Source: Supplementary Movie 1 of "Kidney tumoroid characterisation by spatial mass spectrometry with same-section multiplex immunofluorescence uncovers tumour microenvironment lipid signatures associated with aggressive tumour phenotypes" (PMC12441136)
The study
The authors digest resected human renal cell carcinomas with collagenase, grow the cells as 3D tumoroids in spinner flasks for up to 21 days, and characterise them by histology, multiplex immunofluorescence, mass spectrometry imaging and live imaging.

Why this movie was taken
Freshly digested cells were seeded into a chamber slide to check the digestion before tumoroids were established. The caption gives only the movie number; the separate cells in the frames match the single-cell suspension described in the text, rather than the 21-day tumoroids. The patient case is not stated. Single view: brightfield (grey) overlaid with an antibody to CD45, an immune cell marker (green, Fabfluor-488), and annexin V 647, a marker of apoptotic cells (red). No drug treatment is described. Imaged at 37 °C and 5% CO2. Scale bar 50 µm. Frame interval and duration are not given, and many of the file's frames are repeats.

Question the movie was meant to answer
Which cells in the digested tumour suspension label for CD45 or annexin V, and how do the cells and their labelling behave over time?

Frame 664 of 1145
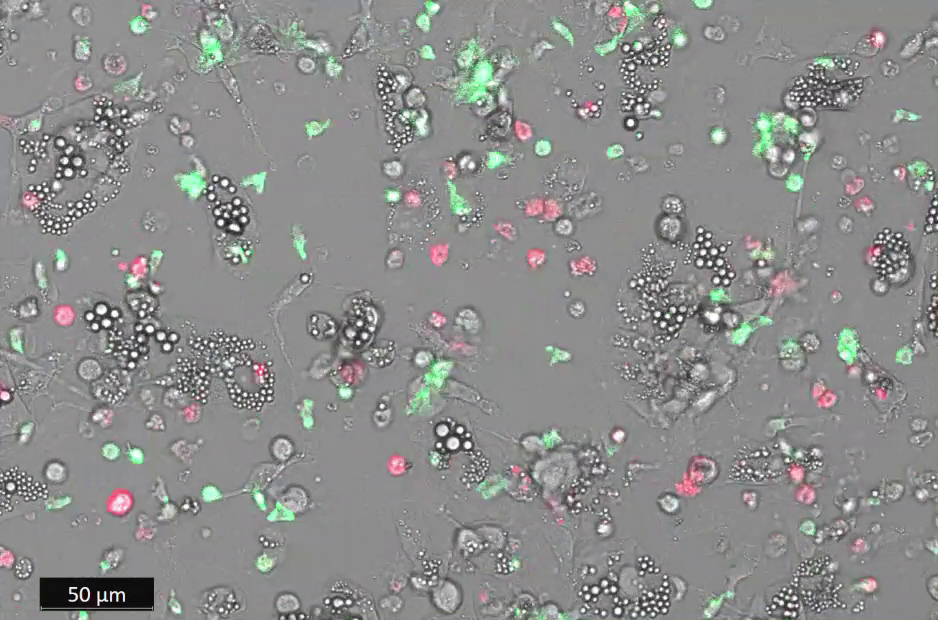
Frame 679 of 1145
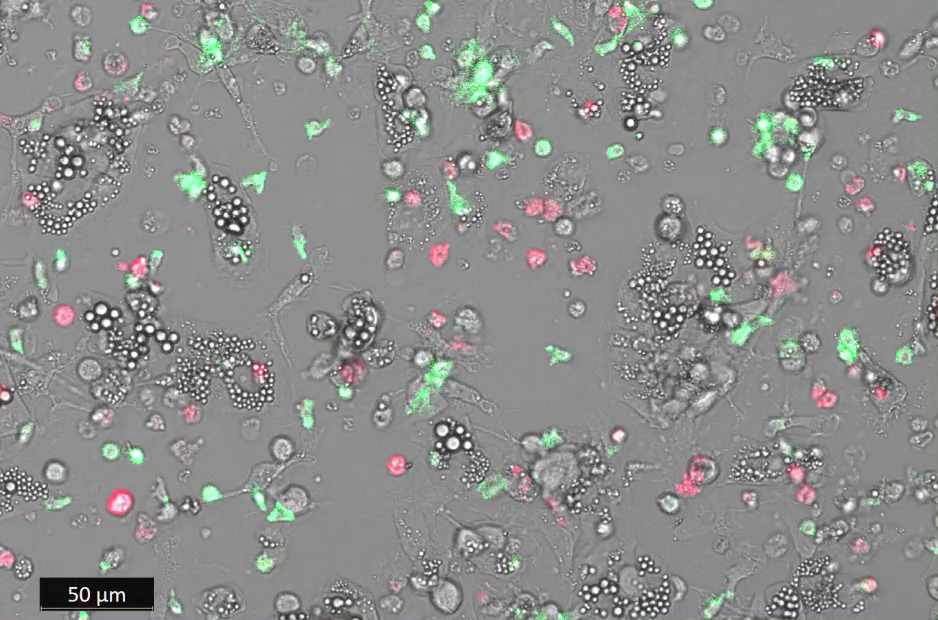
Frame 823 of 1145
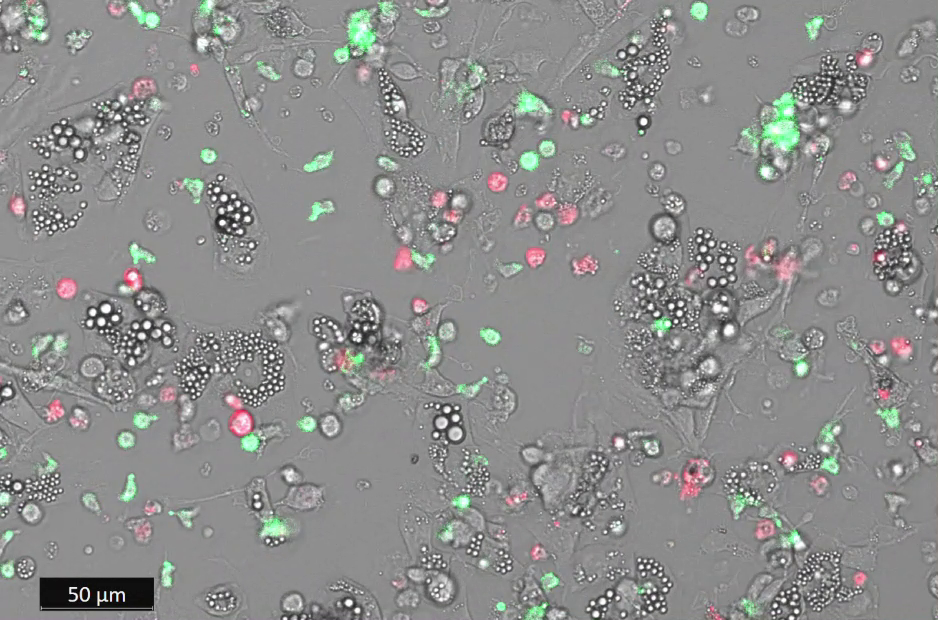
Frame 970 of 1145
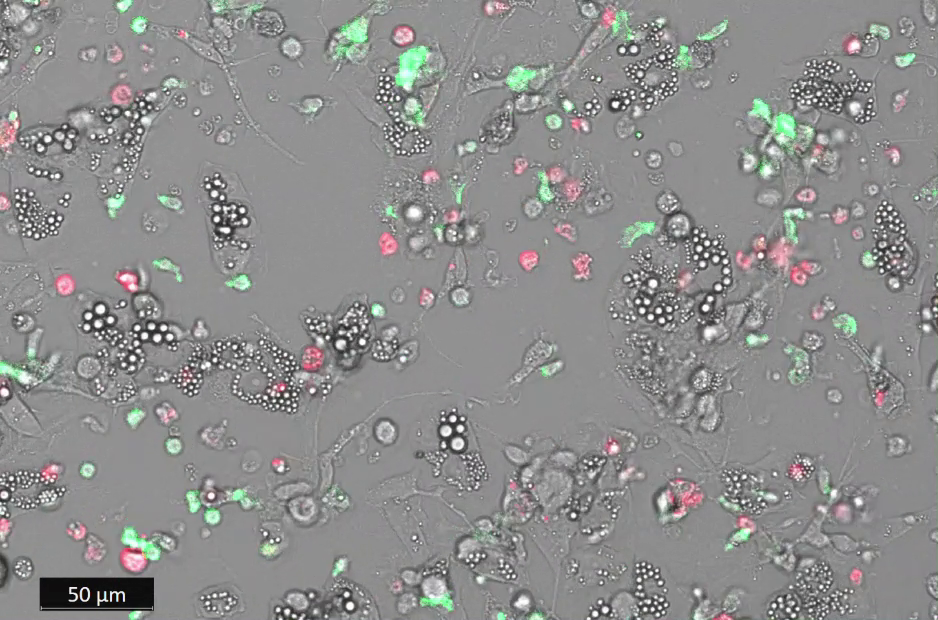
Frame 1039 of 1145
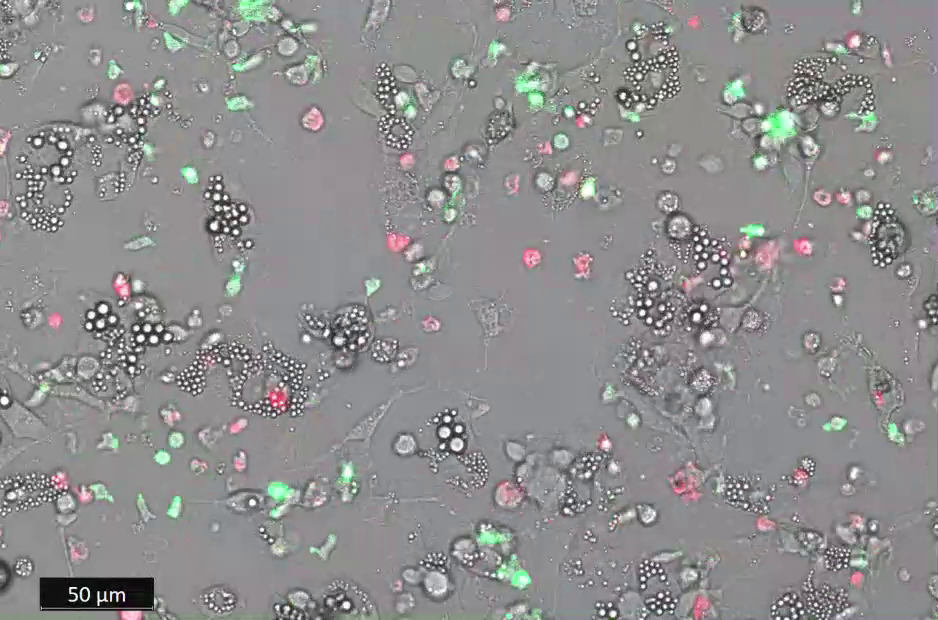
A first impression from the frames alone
A persistent annexin V crescent appears inside a droplet clump about 10 µm from where a CD45-labelled cell had just been. Seen: CD45 label lies over the clump's droplets at 654 and as a compact body in the gap between droplet groups at 664 and 679 (repeated moment). At 686 that CD45 body is gone and a faint annexin V crescent lies roughly 10 µm away. It stays there through 719, 784, 850, 970 and 1144. This qualifies the notes' reading that leukocyte contacts with this clump brought no obvious death. Inference: the crescent could be a droplet-cell region damaged at contact, the leukocyte itself dying and losing CD45, a delivered corpse, or an older corpse uncovered or brought into focus. It is one event, and similar contacts elsewhere left no label.

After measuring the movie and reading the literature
One dying body among passing immune cells
A small body carrying the cell-death marker annexin V appears in a clump of fat-droplet-filled kidney tumour cells just after an immune cell passes, but ten earlier visits to that spot left no mark, so the timing does not show that the immune cell caused it.

Cause cannot be tested in this movie, and the one test of contact enrichment that could be run found no significant excess. What follows is one event in one clump.

In this digested kidney tumour, CD45-labelled leukocytes crawl over clumps of droplet-filled cells. The first reader saw an annexin V crescent appear in a clump just after a leukocyte had been there. That is confirmed. The file holds about 77 real moments. After drift correction, annexin at the spot stays at 5 or less from 33 to 649, then climbs from 14.6 at 661 to 64-72 late on, while labelled area grows from 54 to 594 pixels. Earlier bright CD45 at the same spot gave no false red.

Two details change. Faint annexin is already present at 661 and 679 alongside the CD45 body, about 11 and then 4 µm from it, so simple conversion of that body is unlikely. And the closest contact came earlier, at 649, when small CD45-labelled pieces lay 1-4 µm from the later label; a leukocyte fragment remains possible.

Did the visit matter? Leukocytes came within about 10 µm of this spot in ten separate earlier episodes, and none was followed by label before 661; within about 5 µm it was none of five. Some 62% of four-moment windows there contain a contact. Across the field, 28 of 38 candidate new annexin sites had a nearby leukocyte, against 26.1 expected from the same places at other times (P = 0.31); tighter and stricter versions give P = 0.36 to 0.46. Against my reading, all these comparisons lean slightly above expectation, the sites are not independent, and a rare killing event would be missed.

The strongest alternative is old dead material. An annexin body some 15-20 µm to the right lost about half its peak signal between 661 and 679, just as the new label rose. It was still in place at 661 and faintly until 751, so it did not move over as a whole, but a piece may have. The lower clump also carried an annexin body from frame 1 to about 571, and a neighbouring droplet cell flared for one moment at 603-617. Gradual growth in place slightly favours slow local death; that is inference.

The passages read and Fig. 3A show only that both labels are present; Movie 2 cannot test this. The nearest paper, PMC8410835, already shows harmless T-cell contacts adding up to death with identified effectors. What remains is a real annexin onset of undetermined cause.

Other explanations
1. Older dead material displaced, broken up or refocused (about 30%, raised after the re-check). For: a neighbouring annexin body at (739,274), 25.5 peak at 661, fell to 13.2 at 679 and 11.3 at 707 while the crescent rose. Another annexin body lay in the lower clump from frame 1 until about 571, and label flared on the dark droplet cell at (709,317) in the 603-617 moment only. Against: the neighbour still shows both at its place at 661, when the new spot appears, and as a dim body until 751; nothing is seen travelling; the new label then keeps growing.

2. A leukocyte fragment or dying leukocyte (about 14%). For: CD45 pieces at the site at 649; new two-lobed body in brightfield at 691. Against: the main CD45 body and faint annexin coexist separately at 661 and 679, disfavouring simple conversion of that body.

3. Leukocyte-inflicted damage (about 10%). For: order and proximity. Against: 0 of 10 earlier episodes, no significant field-wide excess, no effector marker.

4. Other, such as an engulfed corpse or digestion damage (about 8%). Compression artefact essentially excluded.

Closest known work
Nearest: PMC8410835 (passages opened). Cytotoxic T cells often fail to kill solid-tumour cells in single contacts, and sublethal hits add up. Same: repeated contacts without death. Differs: identified antigen-specific T cells, damage reporters, many cells. Left as new here: only one uncaused-or-unknown example in fresh human kidney tumour digest.

PMC3171411 (passages opened): perforin and antigen-specific CD8 cells rapidly expose annexin V-binding lipid on targets. Differs: defined effectors, flow assays.

PMC4011687 (passages opened): keratinocyte killing after long attachment (average 21 h), with 5-7% baseline death without T cells. Differs: mouse skin cells, caspase dye.

PMC12894369 (passages opened): kidney-cancer T-cell receptors tested on autologous organoids by LDH and interferon-gamma. Differs: bulk readout.

PMC7612538 (not opened; title and opening only): live tracking of corpse clearance in fly embryos.

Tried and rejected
Chroma bleed or compression: rejected, 407 and 467 bright green without red. Drift: corrected. Direct conversion of the compact CD45 body: disfavoured. Whole neighbour body simply moving to the spot: disfavoured, both present at 661, but partial transfer not excluded. First onset detector (171 events, 101 with CD45 nearby, same-place base 64%, same-time textured sites 71%): too many drifting bodies, replaced. The replacement recovers the crescent in its 38-site set; its 9-site strict set does not contain the crescent, so that set is only a side check. Background noise estimate spoiled by labelled cells, unused. One script failed.

